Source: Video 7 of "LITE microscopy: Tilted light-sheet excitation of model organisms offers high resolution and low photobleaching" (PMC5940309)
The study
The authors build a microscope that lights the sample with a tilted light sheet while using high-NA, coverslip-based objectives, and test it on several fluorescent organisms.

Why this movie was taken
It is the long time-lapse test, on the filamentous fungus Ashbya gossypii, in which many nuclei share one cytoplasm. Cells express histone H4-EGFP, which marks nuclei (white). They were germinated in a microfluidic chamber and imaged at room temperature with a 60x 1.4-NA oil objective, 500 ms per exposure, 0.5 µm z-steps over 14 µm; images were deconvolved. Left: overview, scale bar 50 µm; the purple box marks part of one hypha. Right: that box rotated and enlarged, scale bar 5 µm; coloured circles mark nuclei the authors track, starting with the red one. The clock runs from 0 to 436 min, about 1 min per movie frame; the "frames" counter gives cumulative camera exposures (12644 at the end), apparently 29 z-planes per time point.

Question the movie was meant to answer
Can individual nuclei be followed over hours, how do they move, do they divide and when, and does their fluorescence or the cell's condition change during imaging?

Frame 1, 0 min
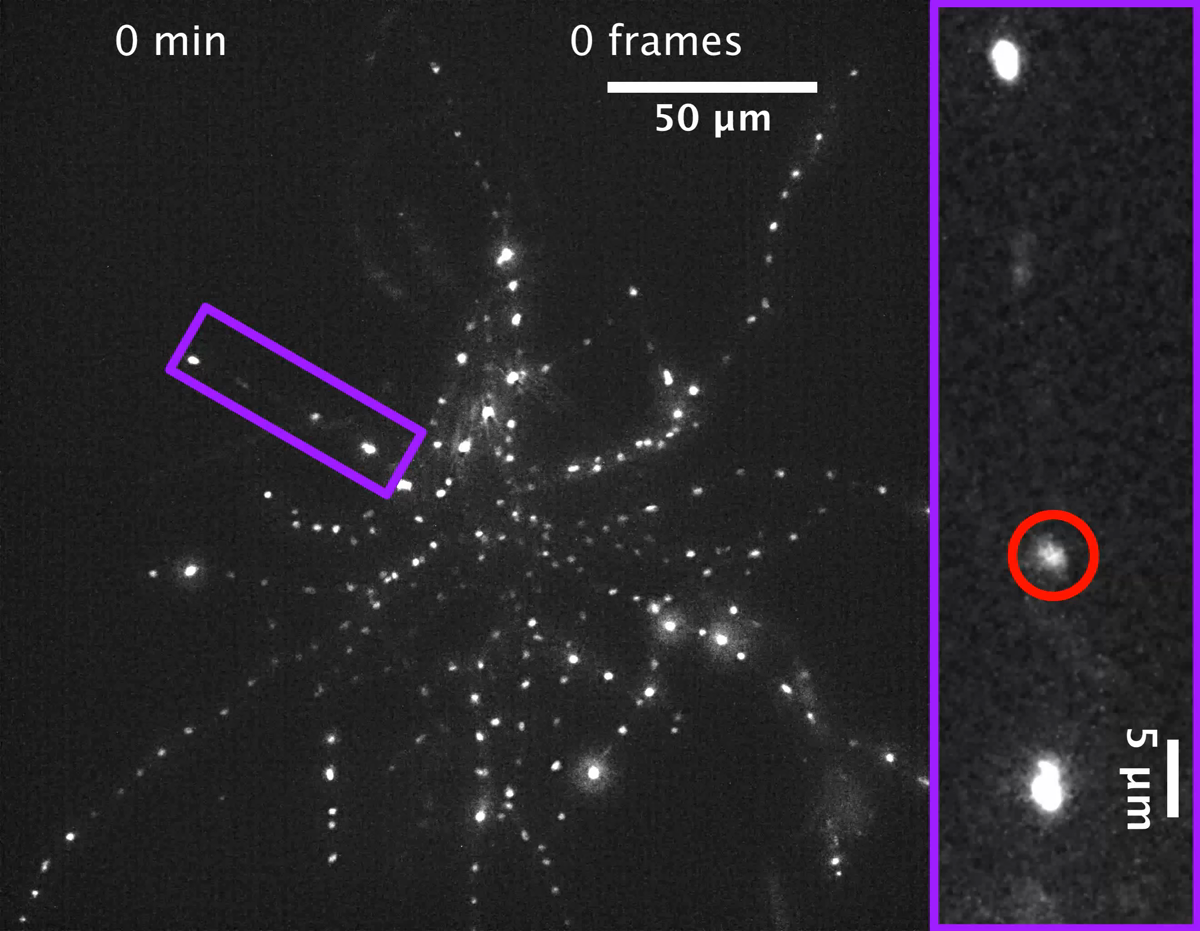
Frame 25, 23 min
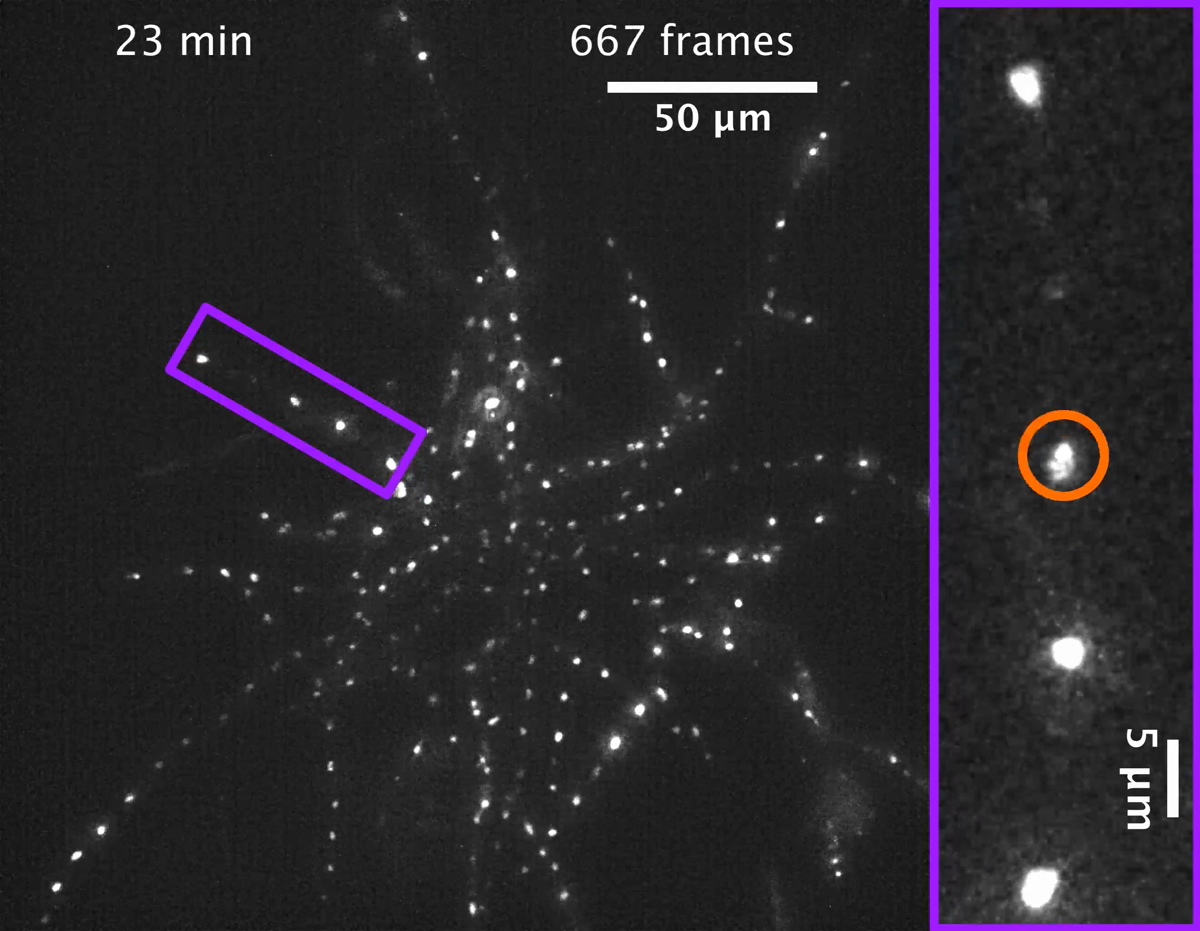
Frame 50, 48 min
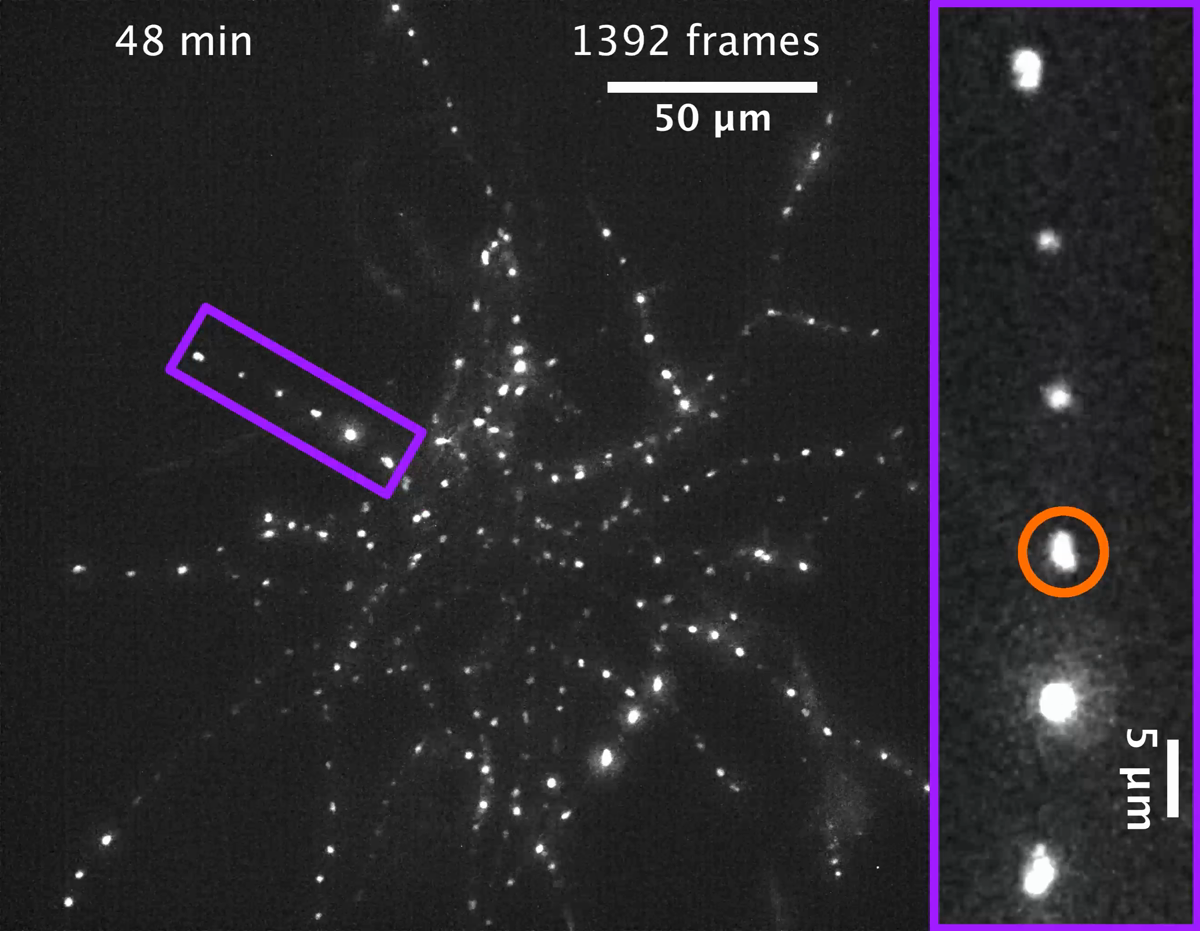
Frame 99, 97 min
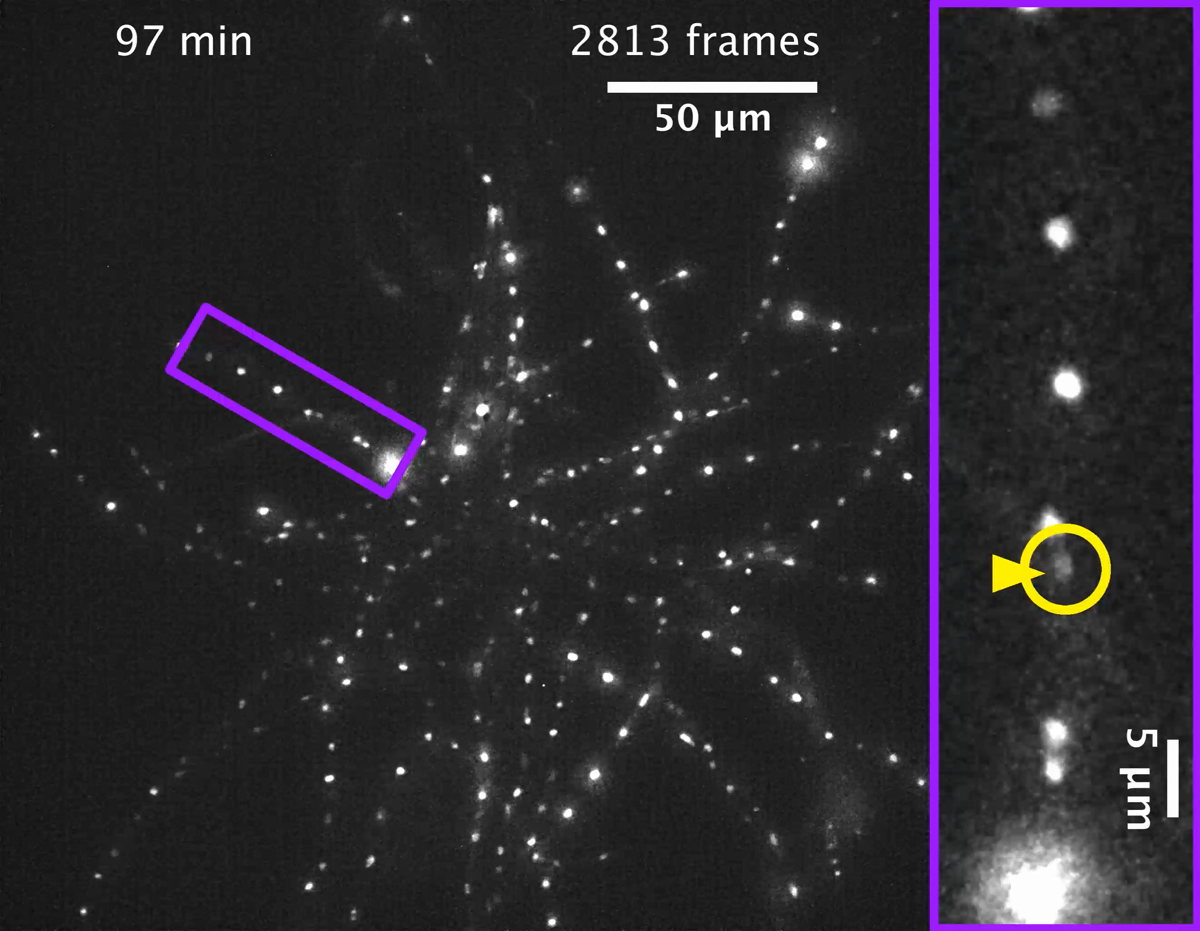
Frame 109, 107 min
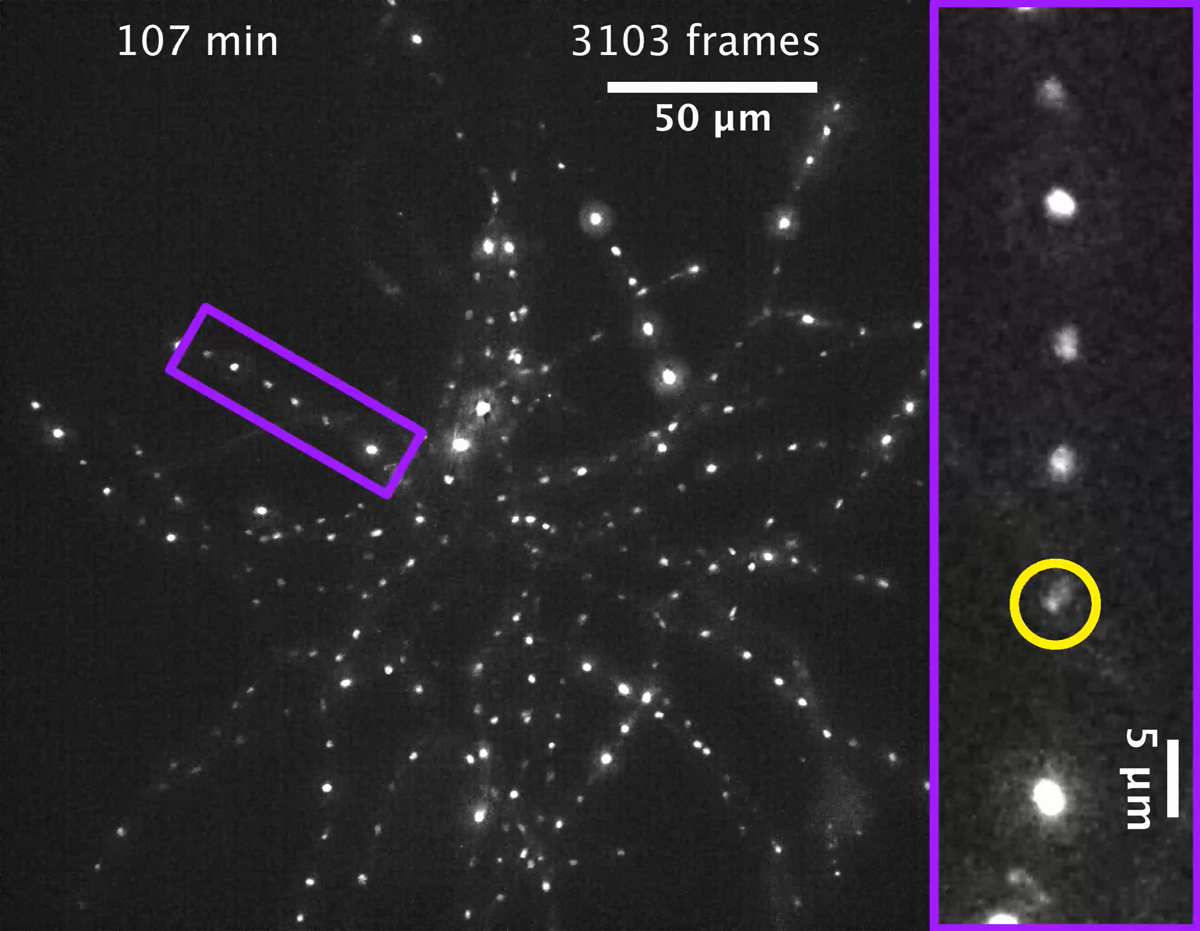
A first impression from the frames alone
Nuclear number rises much less than the observed division rate predicts. Seen: the tracked lineage divides four times, and several neighbours divide or probably divide, yet the boxed segment gains few nuclei and the detected number in the whole field rises only by about a third. Inference: most new nuclei are exported toward tips beyond the field, or many nuclei rarely divide, or nuclei are lost or go undetected in depth. The boxed segment could therefore act as a nuclear source for the rest of the hypha.

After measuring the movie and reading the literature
Nuclear count lags because nuclei flow outward
In this fungus the number of visible nuclei rises by only about 28% in seven hours although a tracked family of nuclei keeps dividing; many nuclei are carried outward along growing threads, but by a rough estimate this accounts for less than half of the divisions that the tracked family's pace would predict, and flat images cannot say whether the rest were never made or were not seen.

The observation holds for this one colony. Visible nuclei rise from 241 to 309, with a 25-30% rise at 6 of 6 thresholds and stable contrast. In the readable part of the box 3 or 4 nuclei become 5 despite 8 clear divisions and one probable one, so about seven left.

What limits the answer comes first. The movie is a projection, so nuclei lost in depth cannot be counted, and an automatic division census failed. I scored divisions by eye in few hyphae, not blind.

Export is seen. The box end is a growing tip at the start; nuclei later enter a straight extension and a side branch that nearly reaches the top of the field. Early in the movie nuclei drift outward in 11 of 12 angular sectors. The centre of the colony loses half its nuclei while the outer zone gains 2.4-fold. That the box feeds the rest of its hypha is therefore right, but it is what a growing tip segment should do.

Export does not fully close the balance at the lineage's pace. Cycles of about 129 min predict 587-816 births; gain plus outflow, corrected with three hand-counted gates, gives about 190-360, or 0.31-0.51 of that, in 5 of 5 boundaries. The rest may be nuclei that divide less often than the chosen lineage, or nuclei not detected. I cannot separate these. The box's own rate (0.0041 per min, range 0.0019-0.0078) is compatible with the field estimate, so a difference between hyphae is not shown.

Flow slows with time, from 0.29 to about 0.06 um/min, in 11 of 12 sectors, but 10 of 12 still drift outward at the end and the boxed hypha's sector moves faster than before. Whether division slows too is untested: box divisions are six then three (P=0.51), two hyphae show 0-1 late division, and a third shows perhaps 1-3. One right-hand hypha freezes near frame 288, which the paper's statement of no noticeable photodamage does not mention; without an unlit control its cause is unknown.

The paper gives the pedigree but no balance. A review I read describes stable nuclear density during Ashbya growth (PMC7600787). What is left as new is a rough number for how much outflow explains in this colony: a new case of a known kind, of modest interest.

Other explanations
1) Outflow accounts for all of it at the lineage rate (0.15). For: strong early flow; a tracker that misses fast nuclei. Against: corrected births are only 0.31-0.51 of prediction in 5 of 5 boundaries. The correction rests on 3 hand-chosen gates, all before frame 240.
2) Nuclei lost in depth, overlap or dimness (0.45 as a substantial contributor). For: 14 um z-range, overlap, blur, falling central count. Against: same ratio at 6 of 6 thresholds and stable contrast. The simulation tests random misses only (recovery 0.87-0.99), not depth loss.
3) Lower division rate outside the lineage (0.55). For: F and G after frame 290 show 0-1 division in about 1,200 nucleus-min (P=0.013 against the lineage rate). Against: P=0.16 against the second-half box rate, and a third hypha, K, shows perhaps 1-3 splits in the same period, so 0-1 is not general.
4) Division slows with time (0.4). For: box 6 then 3 divisions; pedigree cycles 94, 95, then 140, 149, 166 min. Against: 6 vs 3 gives P=0.51; five related cycles in one hypha.
5) Nuclear destruction in old hyphae (0.1): central count halves, but raw net outflow of 29 from that circle already covers the loss; no disappearance in place established.
6) Imaging stress or local death as the cause of slowing (0.35). For: one right-hand hypha oscillates, then its nuclei jam and freeze at about frames 287-289; nearly still tracks in the upper right reach 33%. Against: slowing begins before that, other regions keep moving, and there is no unlit control. Nutrients or temperature could do it.

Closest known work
Nearest opened: PMC7600787, Syncytia in Fungi (passages). It describes nuclear repulsion and a stable cytoplasm-to-nucleus ratio through Ashbya growth with asynchronous mitosis, and its reference list includes a paper on a force moving Ashbya nuclei toward the tip (Alberti-Segui 2001, title only). Same: nuclei spread into new hypha as it grows. Left as new: only a rough colony-level balance for this movie.
PMC5940309 (opened): same movie; pedigree, cycle lengths, cited cycle range 40-200 min; no balance.
PMC3004950 (abstract only): nuclei degraded in basal cells of Aspergillus oryzae; not shown here.
PMC6775453 (abstract only): nuclei carried with cytoplasm and rerouted in an oomycete.
Primary Ashbya papers (Nair 2010, Anderson 2013, Gladfelter 2006) were not found by search and not read.

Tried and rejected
Split-minus-merge census with time-reversed control: excess splits (134 vs 80) but only about 3 of 9 box divisions recovered, with false ones; not used. Track births minus deaths: dominated by broken tracks. Raw tracker flux: simulation gave 0.87-0.99 recovery, but real gates only 0.5-0.67, so the gates set the correction. Bleaching, scaling, duplicate frames: rejected. Kymograph displacement in hyphae I and H after frame 285: unreliable, hyphae collapse. My earlier claim that growth stalls and outflow nearly ceases was withdrawn: 10 of 12 sectors still drift outward late, and the sector holding the boxed hypha moves faster late (0.154) than early (0.028). My earlier claim that divisions visibly slow in the hyphae checked was also withdrawn (P=0.51; splits in K).

